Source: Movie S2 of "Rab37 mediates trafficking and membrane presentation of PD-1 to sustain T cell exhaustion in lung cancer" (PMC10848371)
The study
The authors ask how PD-1, an inhibitory receptor of T cells, is carried inside cells and delivered to the plasma membrane, and whether the small GTPase Rab37 is involved. T cells in suspension are hard to film live, so human 293T cells were used for live imaging.

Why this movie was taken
It is the empty-vector condition, to be compared with a separate movie of cells expressing RFP-Rab37. Live 293T cells express GFP-tagged PD-1 (green) and RFP empty vector without Rab37 (red); overlap looks yellow or orange. Single merged panel, TIRF microscopy, which shows only about the 100-200 nm nearest the glass; the authors treat each green spot as a cargo-containing vesicle. Lasers 491 and 561 nm. The printed clock appears to read minutes:seconds:milliseconds and runs from about 15 to 39 s; the caption instead says one image every 10 s over 30 s, so the frame interval is unsure. Scale bar 20 µm.

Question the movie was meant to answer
How do the GFP-PD-1 spots near the cell surface behave over time in cells without added Rab37?

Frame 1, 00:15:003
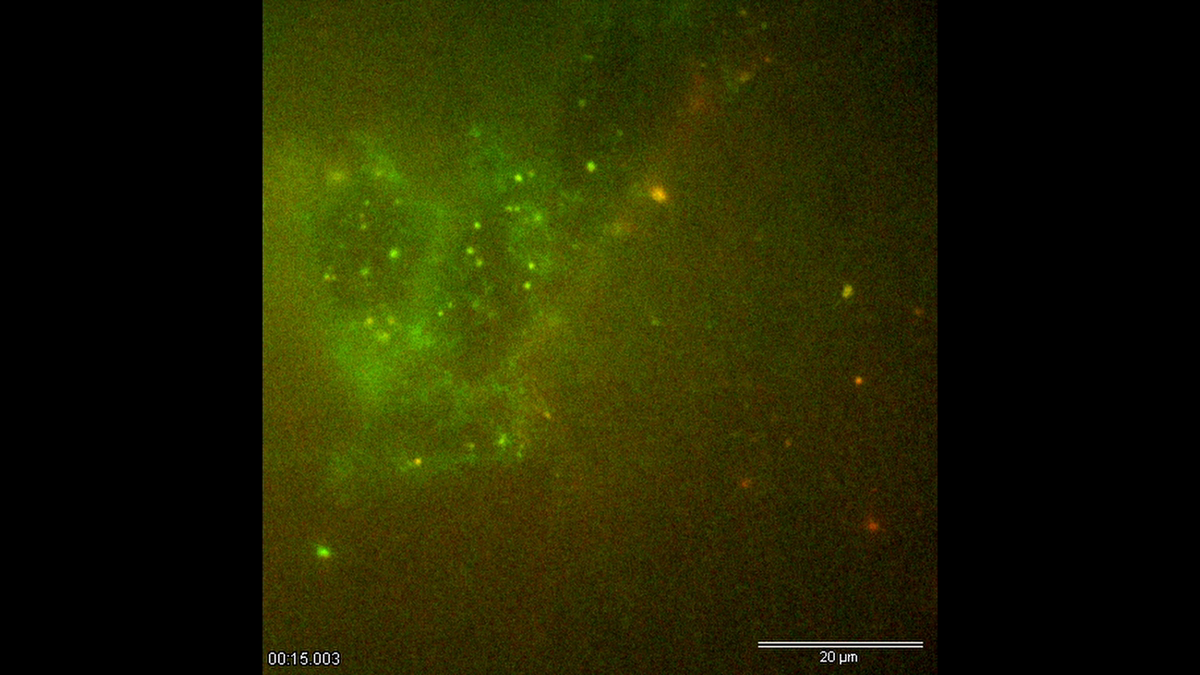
PD-1 is a membrane protein, so the 293T cell must make it in the ER, process its sugars in the Golgi and ship it outward in carriers. In general, such carriers travel along microtubules, are captured beneath the plasma membrane with the help of Rab GTPases, and fuse through SNAREs; endocytosis brings receptor back inside. Rab37 is the candidate Rab here. These cells should carry only RFP without it, so they show how PD-1 compartments behave with whatever trafficking machinery 293T cells already have.

At this moment PD-1 is already close to the adherent surface: roughly two dozen compact GFP-PD-1 spots lie within a footprint some 30-40 µm across, which could be one spread cell or two touching ones. Most stand apart from one another, as separate carriers would, over a patchy GFP haze that probably combines PD-1 in the plasma membrane with nearby ER. The diffuse RFP signal does not trace this footprint, so how much free RFP the cell holds is unclear. Nearly every distinct GFP spot also carries RFP-channel signal in the same place, in widely varying proportion. Free RFP has no Rab to put it there, so lysosomes, autofluorescence, aggregates or signal crossing between channels are possible. I call the spots carriers, as the authors do, but arriving carriers, docked ones, endosomes and lysosomes would look alike in one frame; movement and persistence should help.

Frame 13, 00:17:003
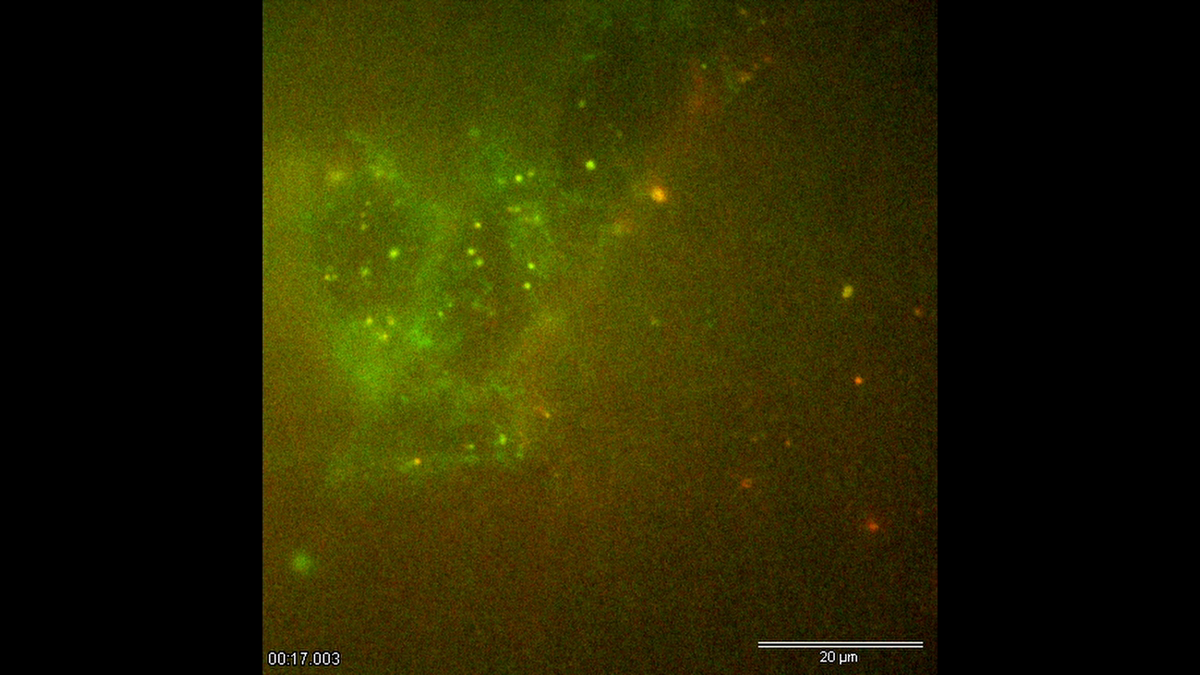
Most PD-1 carriers are being held in place beneath the adherent membrane: nearly every bright GFP-PD-1 spot within the footprint keeps its position relative to its neighbours across 2 s of clock time. In other cells, motor-driven carriers commonly cover about a micrometre per second, so these are probably tethered, docked or caught in cortical actin, though slow or stationary endosomes would look the same. A few dim spots change: one beside the brighter carriers becomes clearer, while others fade. They may be moving in depth, and no spot shows the outward-spreading flash that would suggest fusion.

The exception is the isolated GFP body outside the footprint, which travels nearly 3 µm while dimming and broadening. It is probably a PD-1-bearing fragment or extracellular vesicle drifting away from the glass, although transport in an unseen process is possible. Its broad blur suggests the illumination reaches deeper than ideal TIRF, so not every spot need lie at the membrane.

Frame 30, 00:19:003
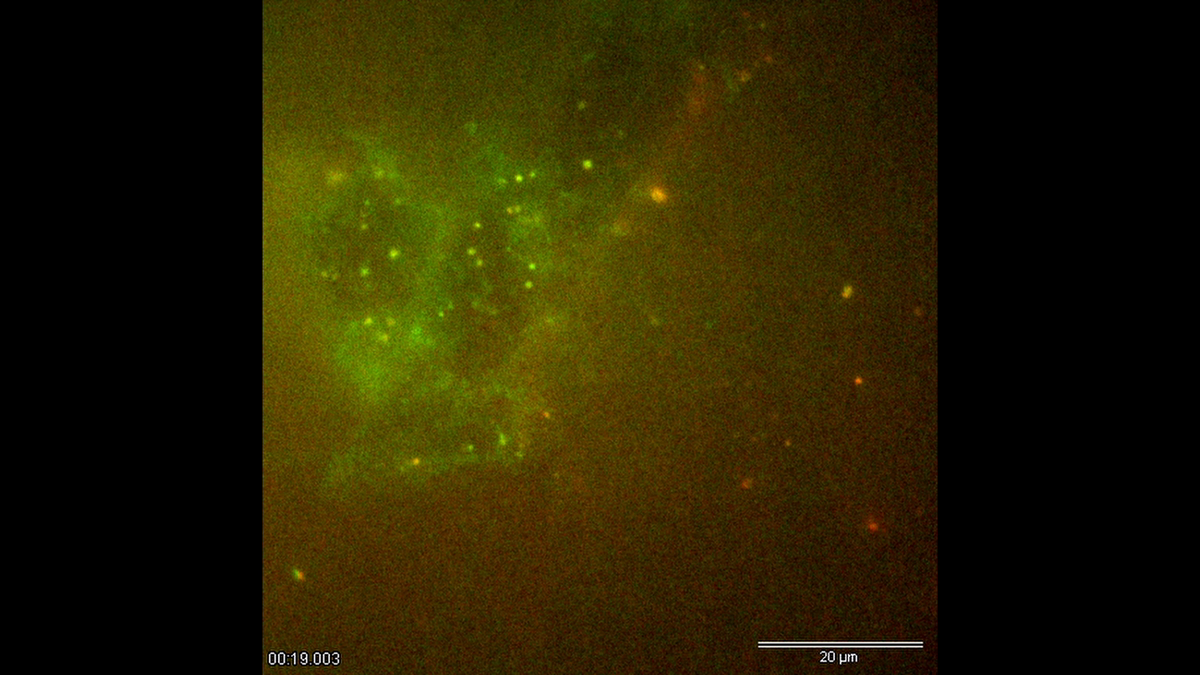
The PD-1 carriers stay confined beneath the adherent membrane. Nearly all the bright GFP-PD-1 spots are still present 4 s after the first frame, and those that shift, such as the bright isolated one just beyond the upper edge of the footprint, move only a few tenths of a micrometre. Such short displacements fit jiggling on a tether or within a cortical actin cage better than sustained microtubule runs, though slow endosomes or lysosomes remain possible. No spot ends in a spreading flash, so this interval gives no evidence of PD-1 delivery by fusion. The GFP haze dims along with the background, so the dimming does not show PD-1 leaving the membrane.

The isolated body outside the footprint sharpens again about 1.5 µm farther on, so my earlier "drifting away from the glass" was too simple: it moves in and out of focus, as a loose fragment or vesicle would. Its GFP and RFP signals lie about 0.4 µm apart while those of the stationary spots coincide, so the cause is not channel misalignment; the body either moved between the two exposures or carries separate PD-1 and RFP regions.

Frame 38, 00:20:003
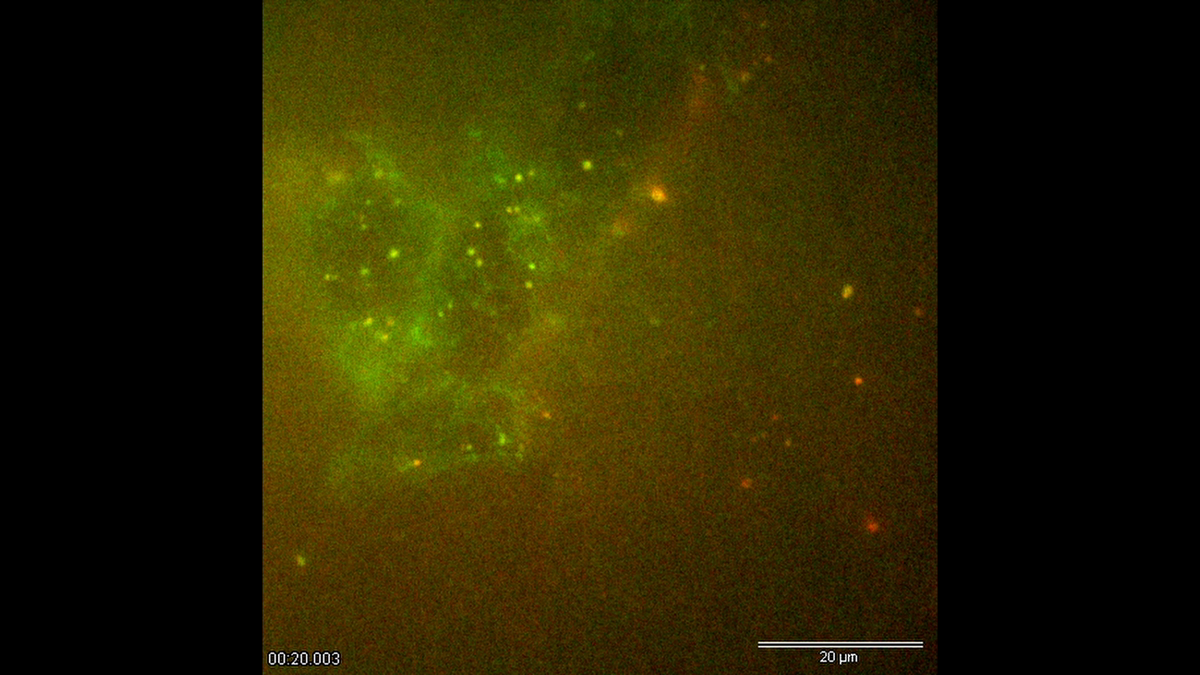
The PD-1 carriers remain held beneath the adherent membrane: over this further second nearly every bright GFP-PD-1 spot stays within a fraction of a micrometre of its place, including the trio over the brightest haze. One member of a faint pair near the cell's outer side shifts about half a micrometre toward its partner, and a dim spot inside the footprint sharpens while a few others weaken. Such changes fit carriers jostling on tethers or moving slightly in depth, though slow endosomes could do the same and the faintest changes are near the noise. No spot disperses into the surrounding membrane, so there is still no sign of fusion.

The loose body outside the footprint moves another 1.8 µm or so, but now it turns back toward the cell. A reversal like this suits a particle diffusing or swirling in the medium better than steady transport or flow. Its GFP and RFP signals lie closer together although it has just moved far, so the earlier offset could come from motion between exposures or from a tumbling particle with separate PD-1 and RFP regions.

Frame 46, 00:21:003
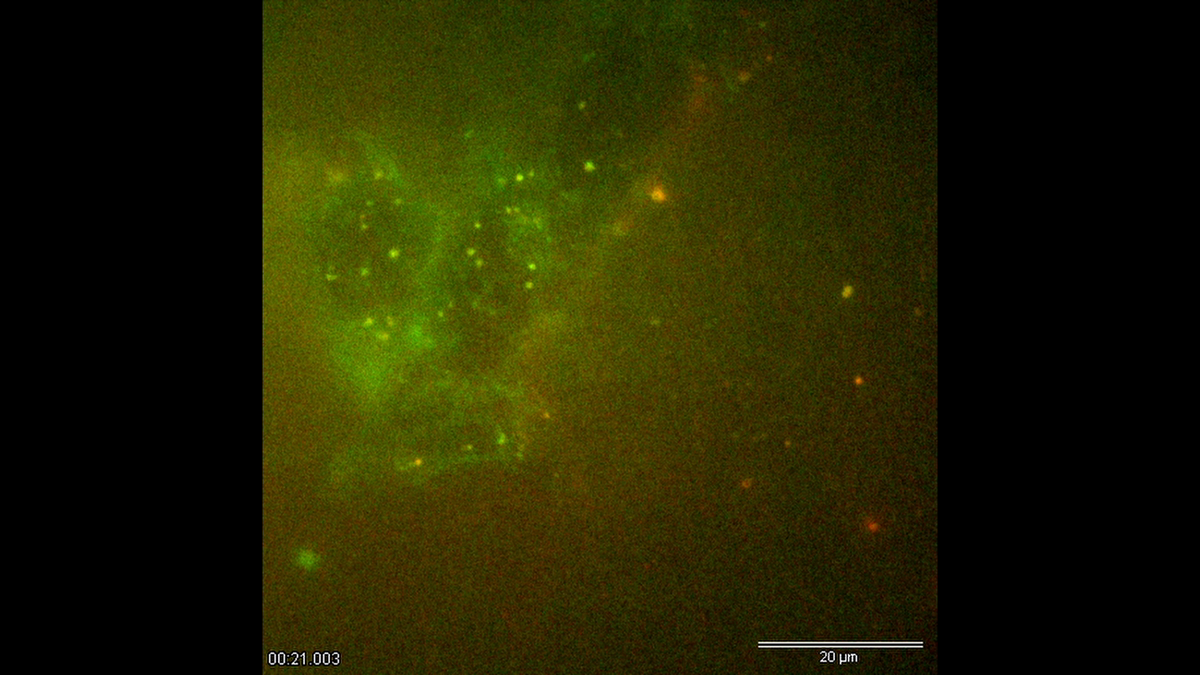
The 293T cell still holds most PD-1 carriers in place beneath its adherent membrane, and only dim spots show short, local changes. The faint GFP-PD-1 pair near the outer side, whose members had begun to close up, now forms one irregular spot. They may have touched or undergone the homotypic fusion common among endosomes, but two carriers closer than the resolution limit would look the same; only staying together would favour fusion. A dim, irregular patch at the upper edge of the footprint changes outline, its brightest point jumping by about 1 µm. Because its shape changes rather than one compact spot travelling, this may be ER or membrane rearranging, or noise, rather than a motor-driven carrier. The bright carrier at the upper edge, with a dim neighbour, moves only about 0.1 µm. No carrier within the footprint spreads into the membrane as PD-1 delivery would predict.

The loose body broadens and loses most of its RFP signal while GFP persists. It is probably defocused or turning, so its spreading is not fusion, especially as RFP weakens in the background too.

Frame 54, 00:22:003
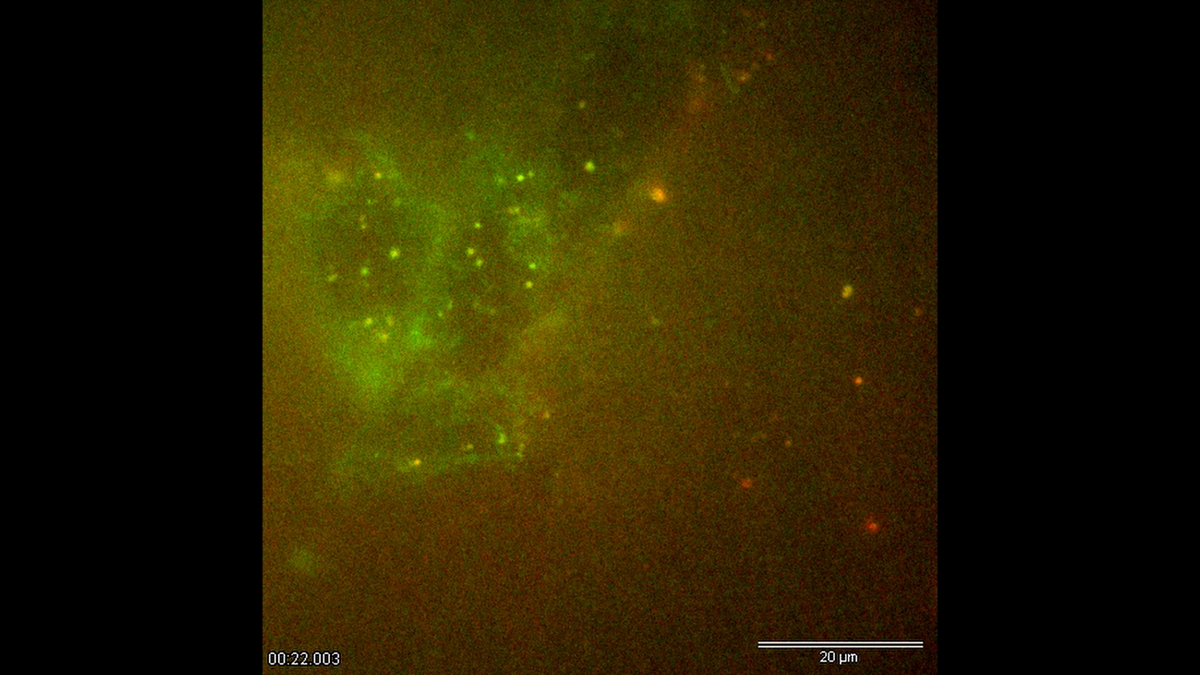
The 293T cell keeps its PD-1 carriers anchored near the adherent membrane for another second. Nearly all bright GFP-PD-1 spots, including the trio over the brightest haze and the carrier at the upper edge, hold position within about 0.2 µm, as expected of tethered or actin-caged carriers, slow endosomes or lysosomes.

The merged spot near the outer side stays single, which is compatible with fusion or clustering. However, a second close pair, below the upper-edge carrier, now also blurs into one elongated spot: its inner member shifts about 0.3 µm toward its partner and loses nearly half its GFP signal. This shows how easily neighbours become unresolvable. Several dim spots weaken, but none leaves a spreading patch of PD-1, so delivery remains unseen.

The loose body dims and broadens further, and its RFP does not recover although background RFP rises, which favours its leaving focus over simply turning.

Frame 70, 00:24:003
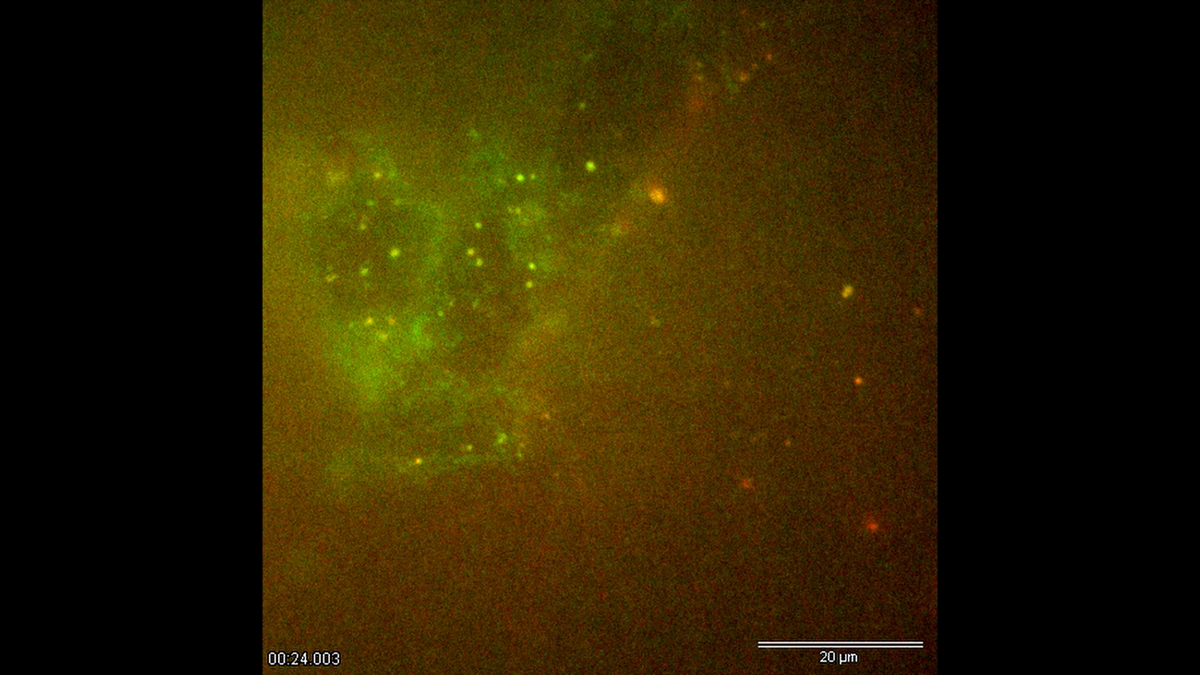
The 293T cell still holds its bright PD-1 carriers in place beneath the adherent membrane, and one close pair now shows that proximity need not mean fusion. The GFP-PD-1 pair below the upper-edge carrier, blurred together at 22 s, is two spots about 1 µm apart again, although one member stays weaker than before; those carriers probably jostled within the resolution limit. The other joined spot, near the outer side, stays elongated rather than rounding up, which keeps two touching carriers at least as likely as homotypic fusion.

Small movements persist: the dim neighbour of the upper-edge carrier shifts about 0.4 µm, within tether range. A patch of PD-1 haze beside the trio becomes crescent-shaped, perhaps a membrane fold or ER rearranging, but no carrier visibly feeds it, so it is not evidence of delivery. The loose body is reduced to a faint, broad trace, as expected if it has left the illuminated depth.

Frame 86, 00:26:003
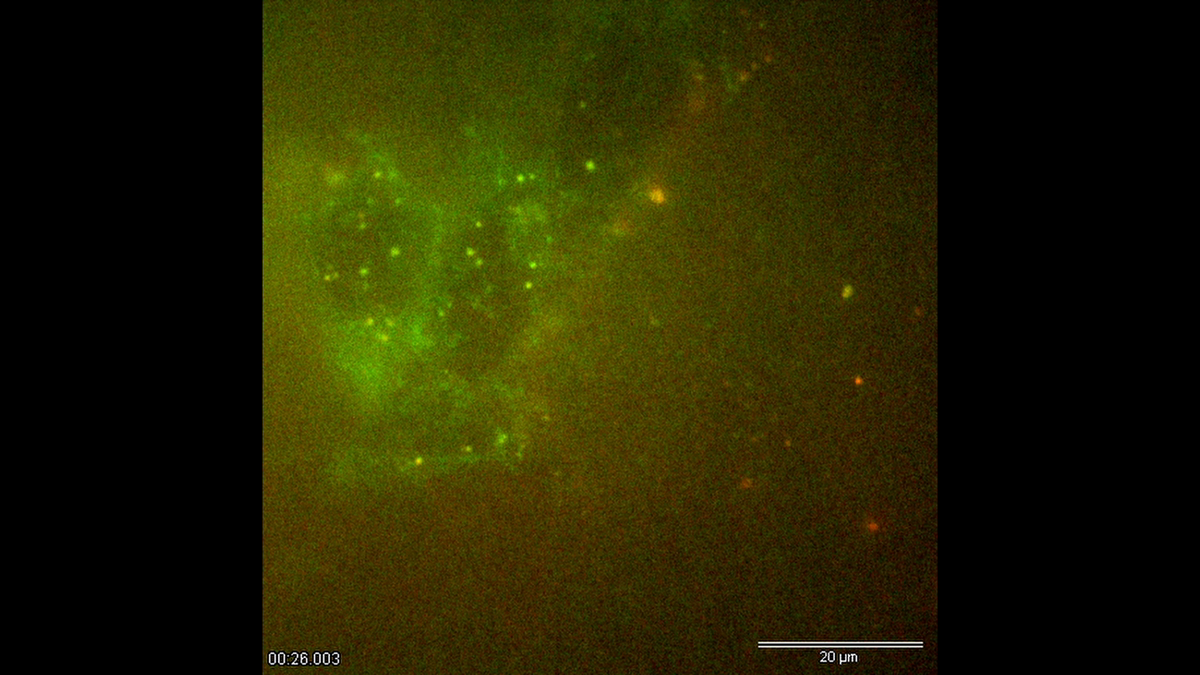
The two PD-1 carriers near the cell's outer side have come apart, so their earlier joining was most likely close contact rather than homotypic fusion. Their elongated GFP-PD-1 spot resolves into two about 1 µm apart, the second dimmer. Splitting of a fused endosome remains possible, but two tethered carriers jostling past the resolution limit explain it more simply, as with the other pair.

The 293T cell otherwise keeps its bright carriers in place, with shifts of a few tenths of a micrometre or less. A dim spot emerges along the haze below the upper-edge carrier and persists for about a second, perhaps a carrier rising into the illuminated depth. The crescent of PD-1 haze beside the trio fills in, consistent with ER or membrane rearranging, and no carrier visibly disperses into it.

RFP weakens across cell and background alike, so the more GFP-dominated look of the dual-signal carriers does not show them losing RFP or gaining PD-1.

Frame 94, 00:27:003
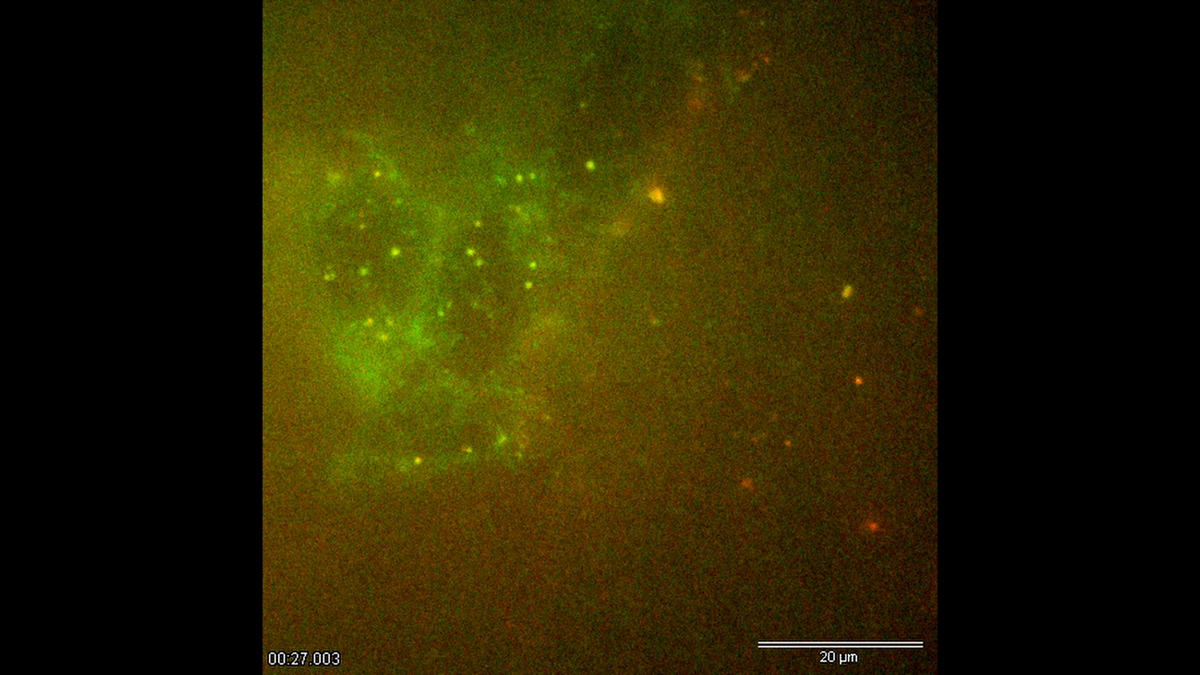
The 293T cell keeps its PD-1 carriers confined beneath the adherent membrane, and the two near the outer side draw together again, from about 1.0 to 0.7 µm apart, while staying distinct. This back-and-forth strengthens the case for two neighbouring carriers jostling on tethers or within cortical actin, and weakens a fused endosome splitting. Nearly all the other bright GFP-PD-1 spots hold position within a few tenths of a micrometre, and none spreads into the membrane as PD-1 delivery would predict. The upper-edge carrier is losing some GFP while its neighbour is not, perhaps by moving slightly in depth.

At the lower edge, a small carrier has signal in both channels, their centres within about 0.2 µm, so the two labels are probably in one compartment or in touching ones. With no Rab on this RFP, a lysosome or an autofluorescent body is a natural candidate.

The dim spot on the haze below the upper-edge carrier has nearly faded, probably by sinking out of the illuminated depth. RFP recovers across cell and background, so the yellower trio has not acquired RFP.

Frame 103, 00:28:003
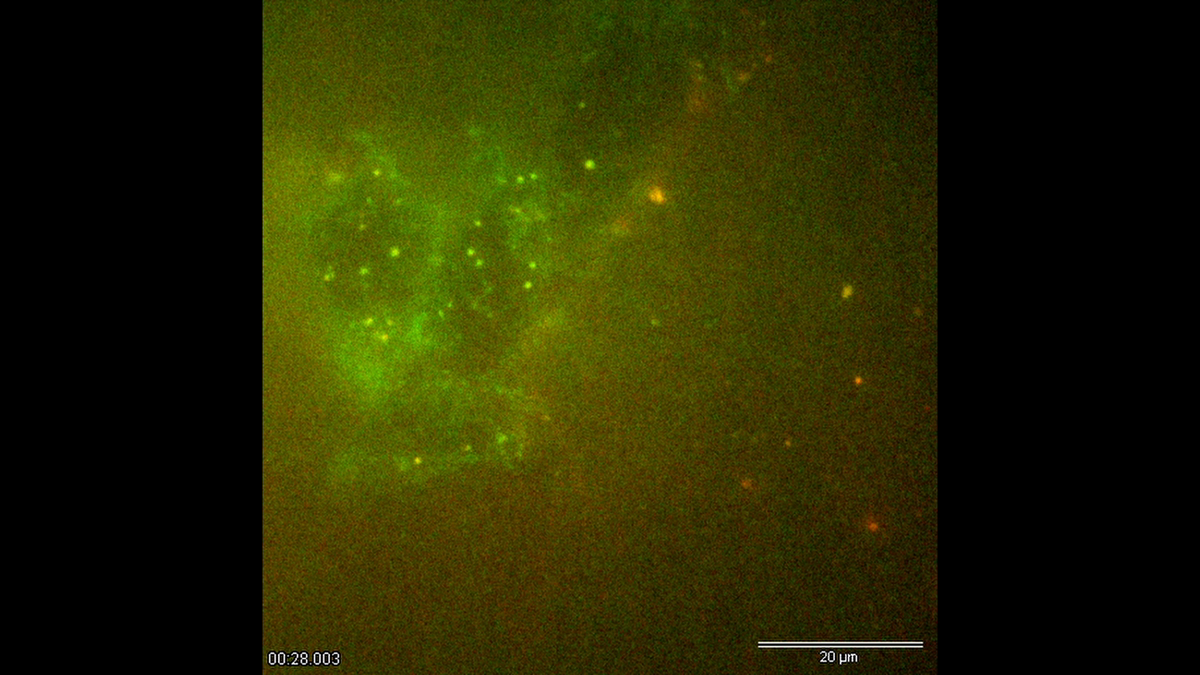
The 293T cell still holds its PD-1 carriers in place, and the clearest local movement is again in the pair near the outer side. The dimmer GFP-PD-1 carrier swings around its brighter neighbour, which barely moves. That change of direction rather than steady travel fits a carrier swinging on a tether or exploring a small actin cage, although a slow endosome could do the same. The trio, the upper-edge carrier and most other bright spots stay within about 0.2 µm.

At the lower edge, an irregular patch of PD-1 loosens into a faint arch. This is probably a membrane fold or ER rearranging, or a slight focus change; with no brightening or outward-spreading ring, it is weak evidence for PD-1 delivery.

The small lower-edge carrier keeps both GFP and RFP signal in nearly the same place although RFP falls across the whole field, so its two signals still point to one compartment or two touching ones.

